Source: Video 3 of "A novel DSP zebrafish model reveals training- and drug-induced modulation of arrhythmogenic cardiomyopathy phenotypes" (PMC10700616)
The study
The authors make stable zebrafish lines carrying mutations in the two Desmoplakin genes, dspa and dspb, as a model of the inherited heart disease arrhythmogenic cardiomyopathy. They examine heart and circulation, cell signalling, and the effects of exercise and drugs, mostly comparing double heterozygotes (dspa+/-; dspb+/-, called "-ab") with wild-type controls.

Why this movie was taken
It is one of a pair (Videos 3 and 4) used to look at blood flow in wild-type and -ab fish. The caption does not say which genotype this is; wild type is likely from the order, but unsure. It is a single-panel bright-field view of part of one fish, with no fluorescent marker; dark and light come from the tissue itself. In the authors' flow analysis, low grey levels along a vessel are red blood cells and high levels are plasma. Age (probably about 3 days), frame interval and scale are not given, and no clock or scale bar is printed.

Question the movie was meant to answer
Is blood moving in this fish, where, how fast, and how regularly?

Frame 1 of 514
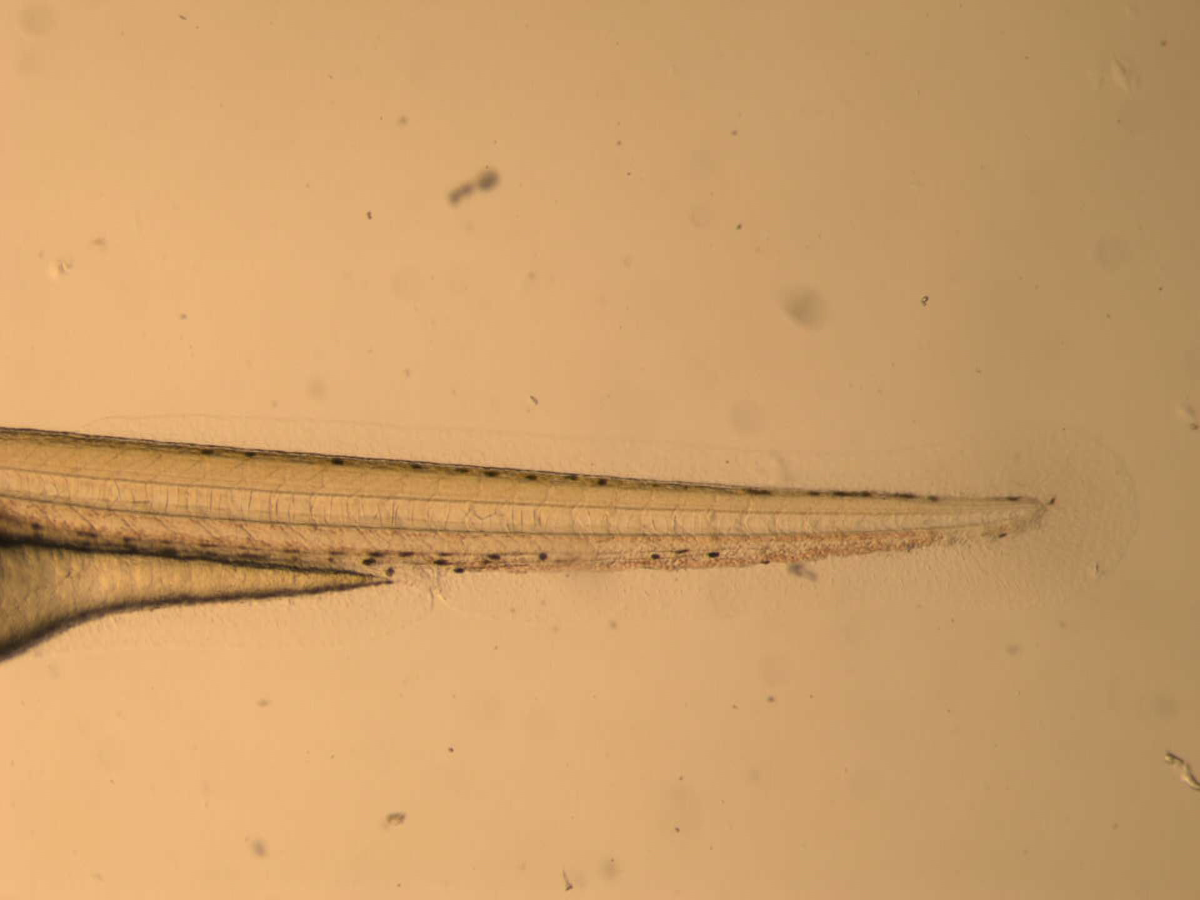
This is the trunk and tail of a young zebrafish, a stretch of circulation driven by a heart that lies out of view toward the head. In larvae of this age, each ventricular beat normally sends blood down the dorsal aorta into the caudal artery beneath the notochord; it turns near the tail tip and returns through the caudal vein plexus and posterior cardinal vein, with side loops between the somites. Desmoplakin anchors cardiomyocyte desmosomes to intermediate filaments, so losing some of it could weaken the coupling of beating cells. Tail flow is a downstream readout of that pump, though vessel resistance and blood cell number also shape it.

The tail looks well formed: vacuolated cells fill a straight notochord, oblique boundaries separate the somites, melanophores line the dorsal and ventral edges, and the yolk extension tapers to a point near the cloaca. Haemoglobin-tinted, granular material, most likely red cells, lies beneath the notochord and is densest in the ventral tail behind the yolk extension, where the venous plexus and caudal haematopoietic tissue lie. The tail therefore appears to contain blood, but one frame cannot distinguish normal plexus filling from slow or pooled cells, nor reveal the genotype.

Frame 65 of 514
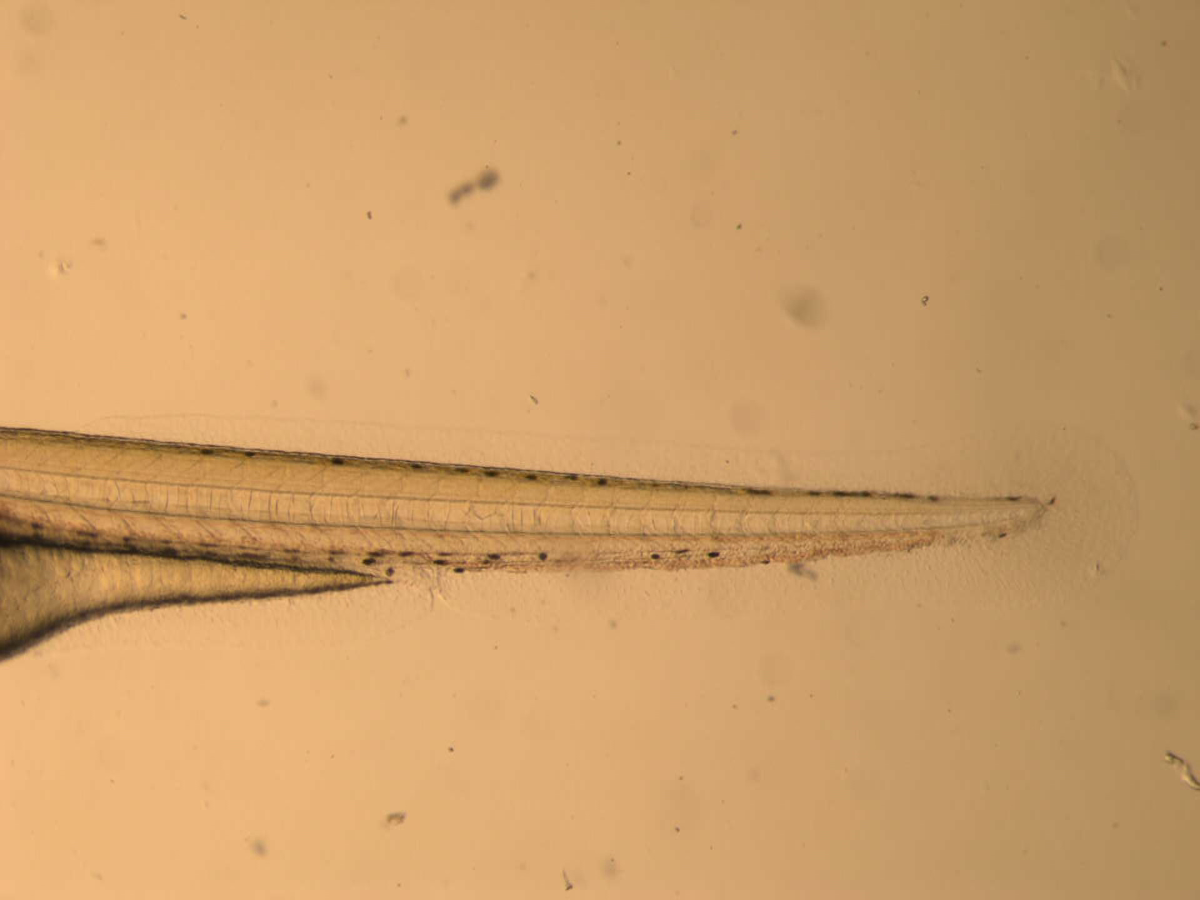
Blood is circulating through this tail. Red cells run tailward in the artery just beneath the notochord and return headward in the broader vein below it, while the melanophores, somite boundaries and notochord cells beside them stay in place. The two streams carry opposite traffic side by side, as expected for dorsal aorta and posterior cardinal vein fed by a beating heart.

The streams also differ in rhythm. Arterial cells alternate between slow drift and fast surges about every eight frames, so roughly eight heartbeats pass here, whereas venous cells above the yolk extension move almost steadily, at about a quarter of a somite per frame. Passage through small vessels has probably smoothed each ejection by then. The vessels end as full as they began, so inflow and return are balanced. The axial muscle does not twitch, probably because the fish is anaesthetised, so the heart and not swimming is moving this blood. Nothing here separates wild type from -ab.

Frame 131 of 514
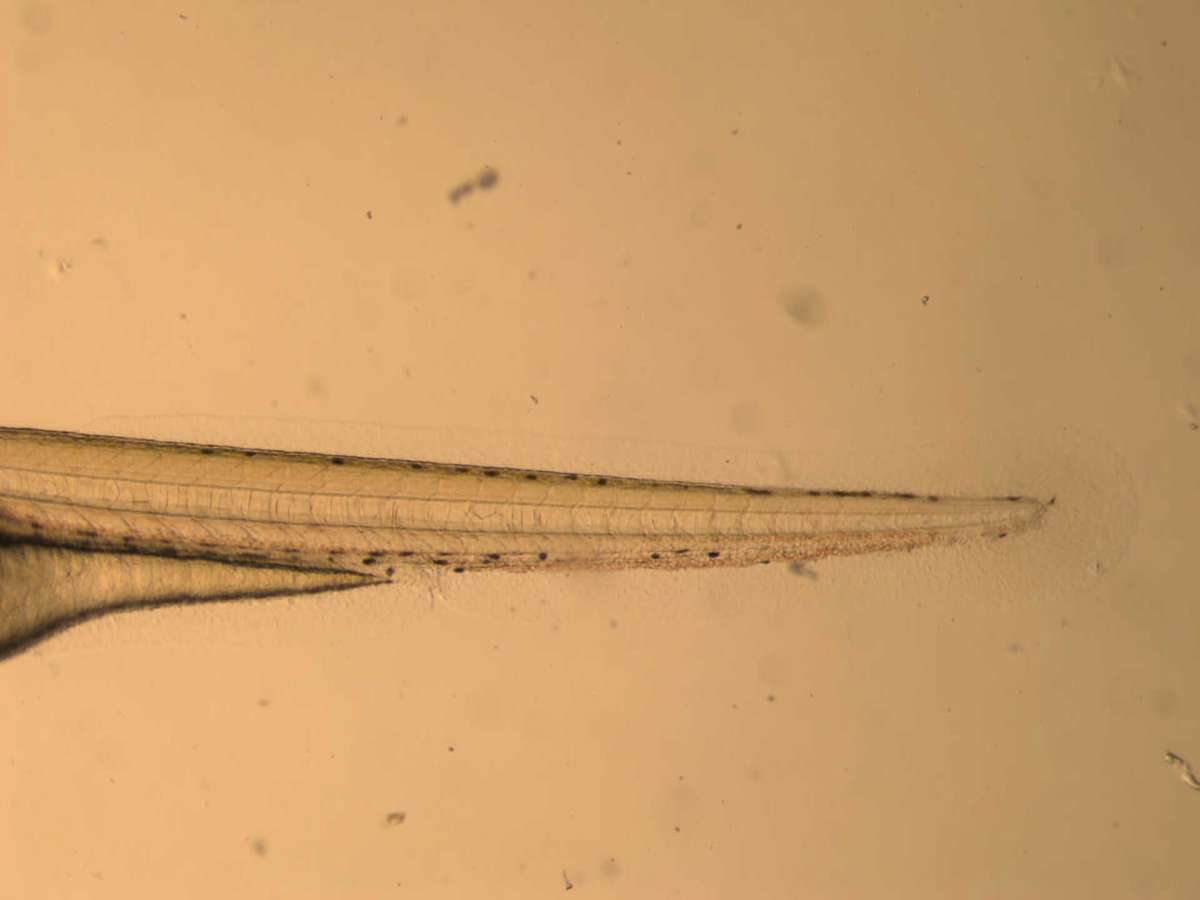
The heart keeps driving red cells round the caudal loop. They travel tailward in the caudal artery, turn ventrally short of the notochord tip and come back headward through the branching plexus along the ventral tail, so this turn closes the circuit. Beyond it the tissue at the tip carries no visible stream of cells.

The artery surges about eight more times, yet its cells keep heading tailward between surges, so pressure stored upstream probably keeps blood moving while the ventricle refills. Single cells cannot be matched between distant moments, but clusters and gaps can be followed from one picture to the next. Plexus redness wavers without a trend, as it would when cells of varying packing pass, and the muscle does not waver with it. No segment empties or congests, which argues against a blockage. The trunk muscle stays still, and genotype remains open.

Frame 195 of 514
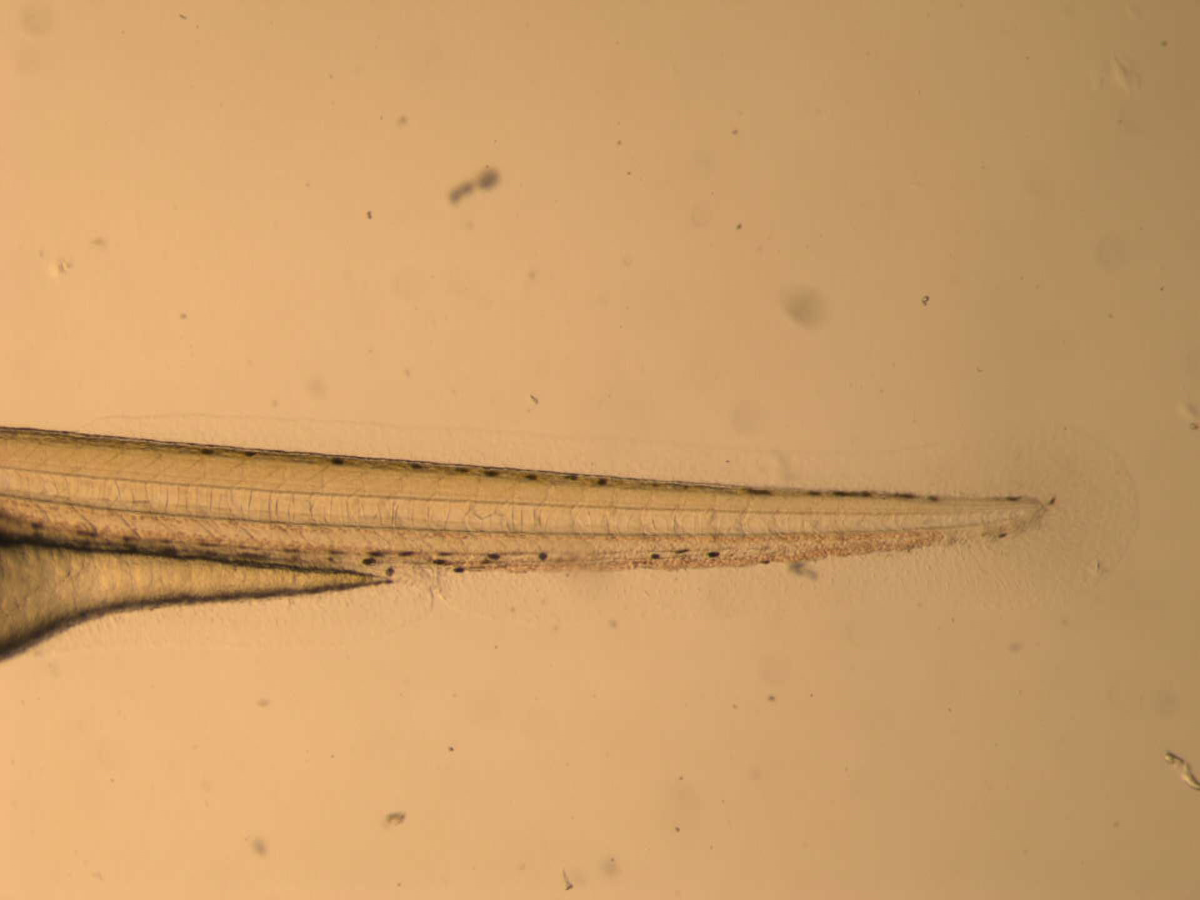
Blood is also reaching the body wall. Red cells pass through intersegmental vessels between the somites, and in the tail these alternate in direction: some carry cells dorsally from the caudal artery, their neighbours carry cells ventrally back to the vein. Each pair therefore makes a small side loop across the muscle. In zebrafish larvae arterial and venous intersegmental vessels occur in roughly equal numbers and favour this alternating order (PMC6737902).

The main loop runs unchanged alongside: the artery surges nearly eight times and the vein returns steadily, with no draining or congestion. The redness of the tail plexus drops slightly, but within its ordinary fluctuation, which fits varying red cell packing and not a fall in supply. The axial muscle remains relaxed, so cardiac output alone is perfusing these vessels. The genotype remains unresolved.

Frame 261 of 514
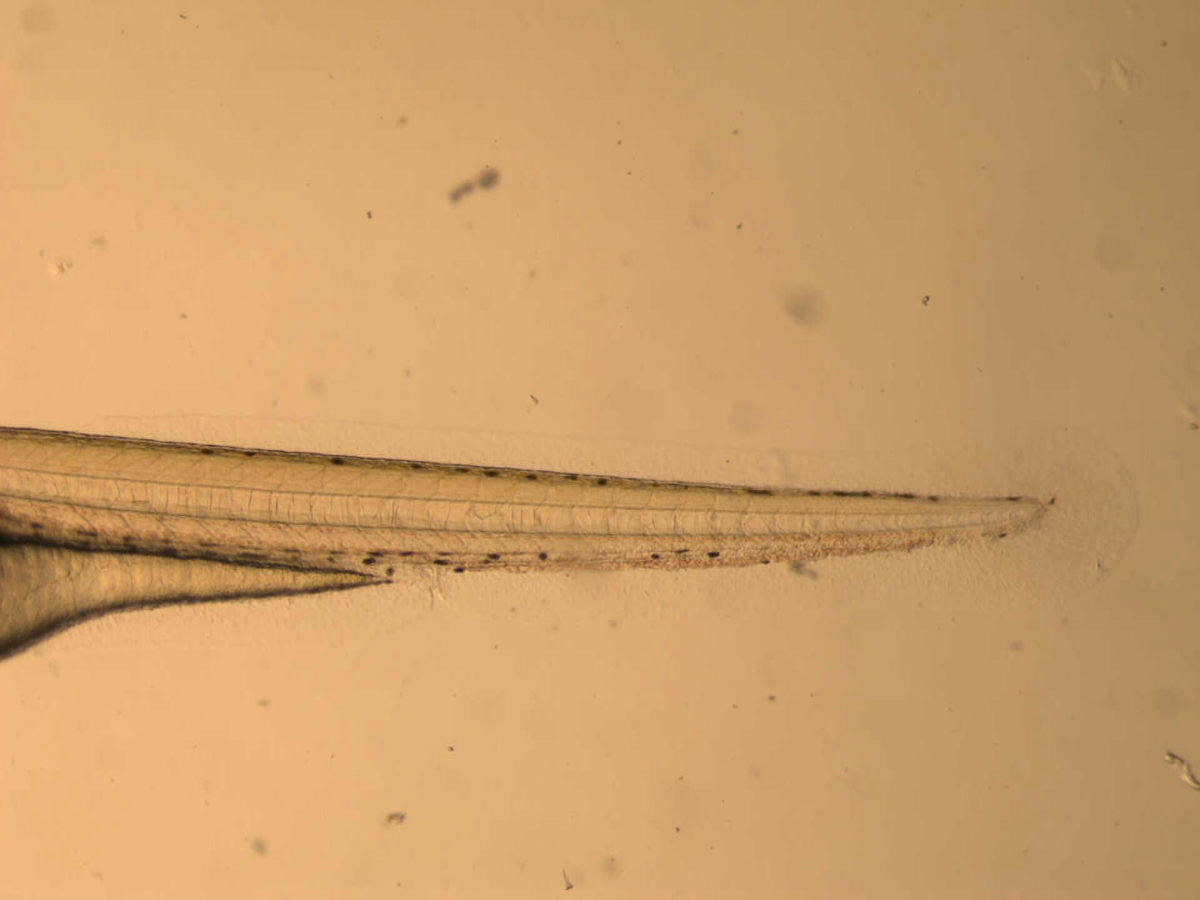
Part of the circulation serves the gut and yolk. A slender vessel on the flank of the yolk near the front of the field carries red cells headward throughout this interval, most likely the subintestinal vein, whose flow in larvae of this age follows the direction of the posterior cardinal vein (PMC4689221). A second small vessel curves round the region of the cloaca and empties into the caudal vein. The axial artery meanwhile surges nearly eight times and the vein keeps returning blood headward.

The moving cells stay inside these vessels. The thin fin fold around the tail shows no obvious haemorrhage, so leakage is not draining the circulation. Desmoplakin also strengthens epidermal junctions in other vertebrates, and the fin fold has no obvious blister or tear, although a partial loss could leave the skin outwardly normal and so does not identify the genotype. The axial muscle remains still.

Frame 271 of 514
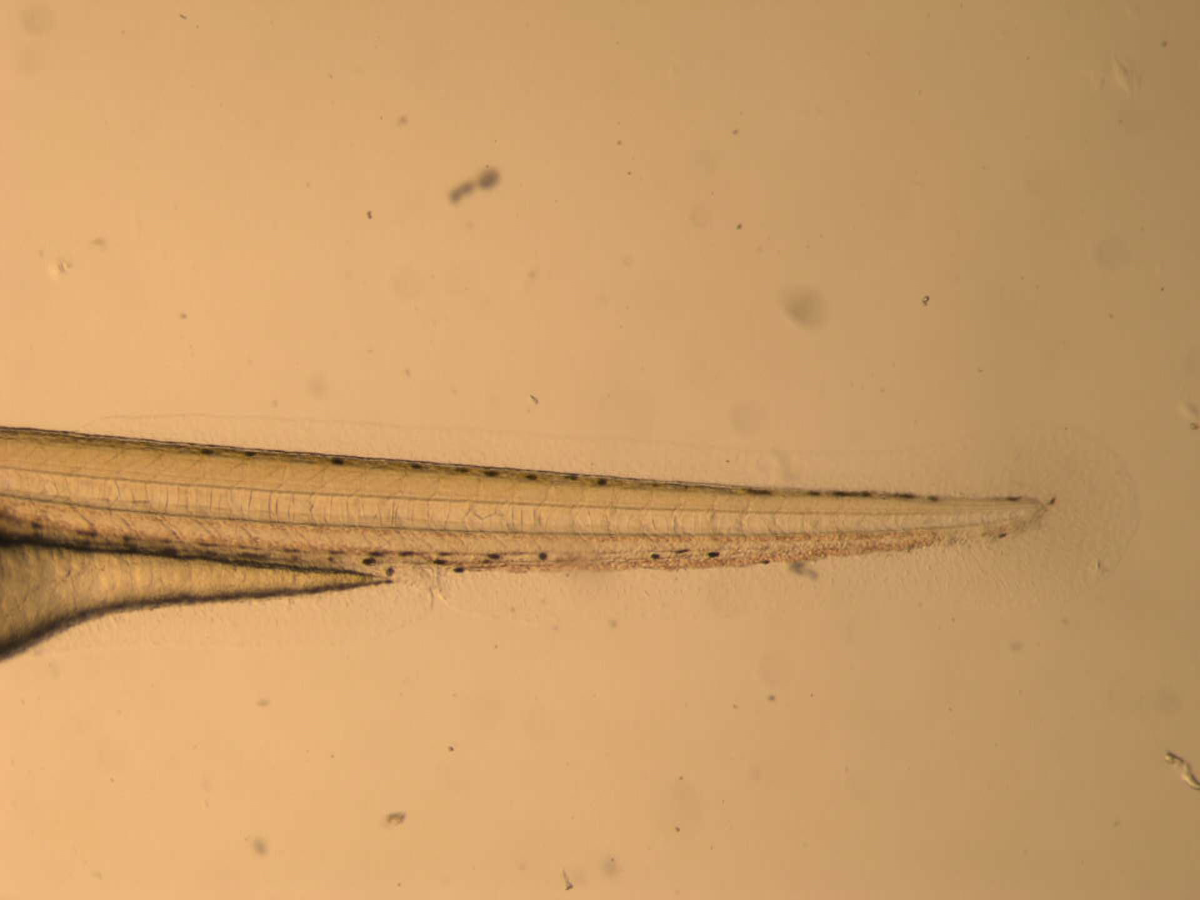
The heart delivers just over one beat in this short interval. Red cells in the caudal artery drift tailward slowly, surge at more than half a somite per picture step of about two frames, then slow again to about half that pace. This fits an ejection followed by run-off while the ventricle refills. The vein moves headward at more than half a somite per step throughout, so the branching bed has damped the pulse.

The beat recurs about every eight frames. At ordinary video rate, 25 to 30 frames a second, that is about 180 to 215 beats a minute, in line with larval means of 186 at three days and 212 at four (PMC9251365), though the true frame rate is not given. Neither vessel drains or congests, as expected when one ejection moves little of the total volume. The axial muscle stays still, and genotype remains open.

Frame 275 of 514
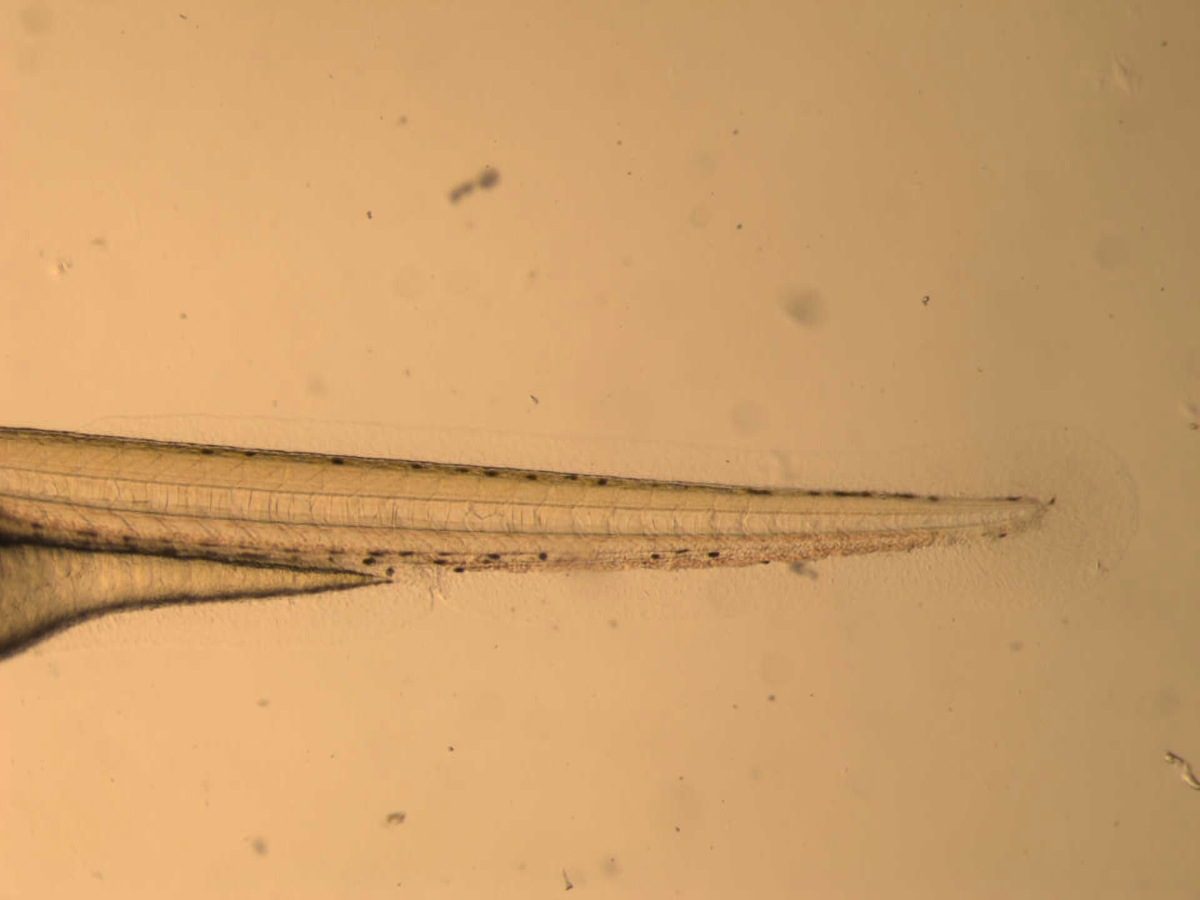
A new ejection reaches the tail during these four frames. Red cells in the caudal artery first creep tailward at about a fifth of a somite per picture step, then at more than half a somite in the next, a roughly threefold acceleration within half a heartbeat. The cells were still moving before the surge, so this artery passes from late diastole to systole without stopping.

The vein has not yet answered: its cells continue headward at about 0.6 somite per step in both. Pressure must pass the intersegmental vessels and plexus to reach it, and those side branches probably absorb most of the pulse. Vessel filling hardly changes, because a surge alters how fast red cells travel more than how many occupy the vessel. The somite boundaries keep their positions, so the trunk muscle contributes nothing. One upstroke says little about regularity, and genotype stays open.

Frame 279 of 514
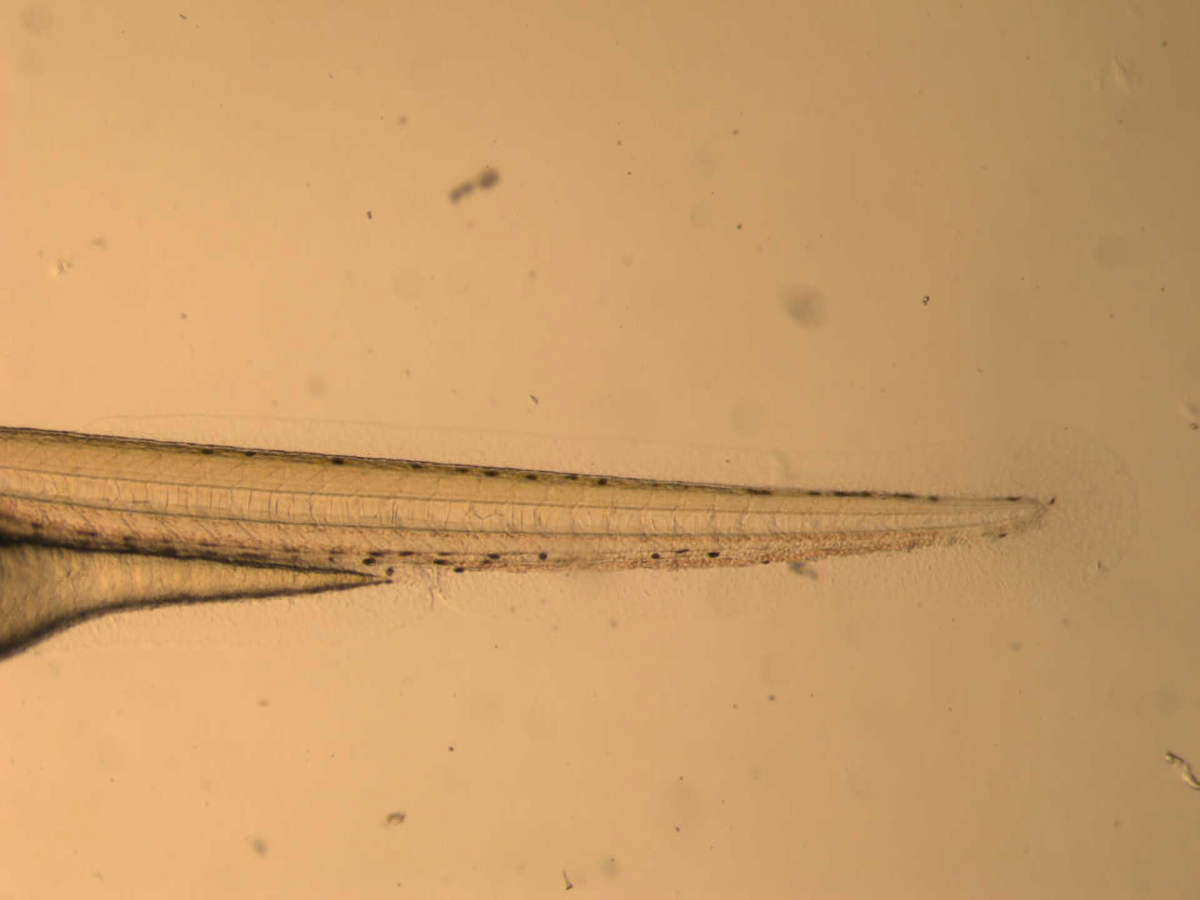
Blood keeps moving in both directions over these four frames as the arterial surge fades. The movie supplies only one new picture here, and across it the venous cells advance headward by more than a somite, a little further for the time than during the surge itself. The vein may therefore be receiving the delayed, blunted push of the beat while the artery is already slowing, although a single step cannot establish that delay.

Artery and vein form two separate streams with a quiet strip between them, so their opposite flows do not blur into one band. Their average density stays nearly constant because cells that leave are replaced at once, which is why steady filling coexists with brisk flow. The somite boundaries and notochord cells hold their positions, so the trunk is still at rest, and the genotype remains open.

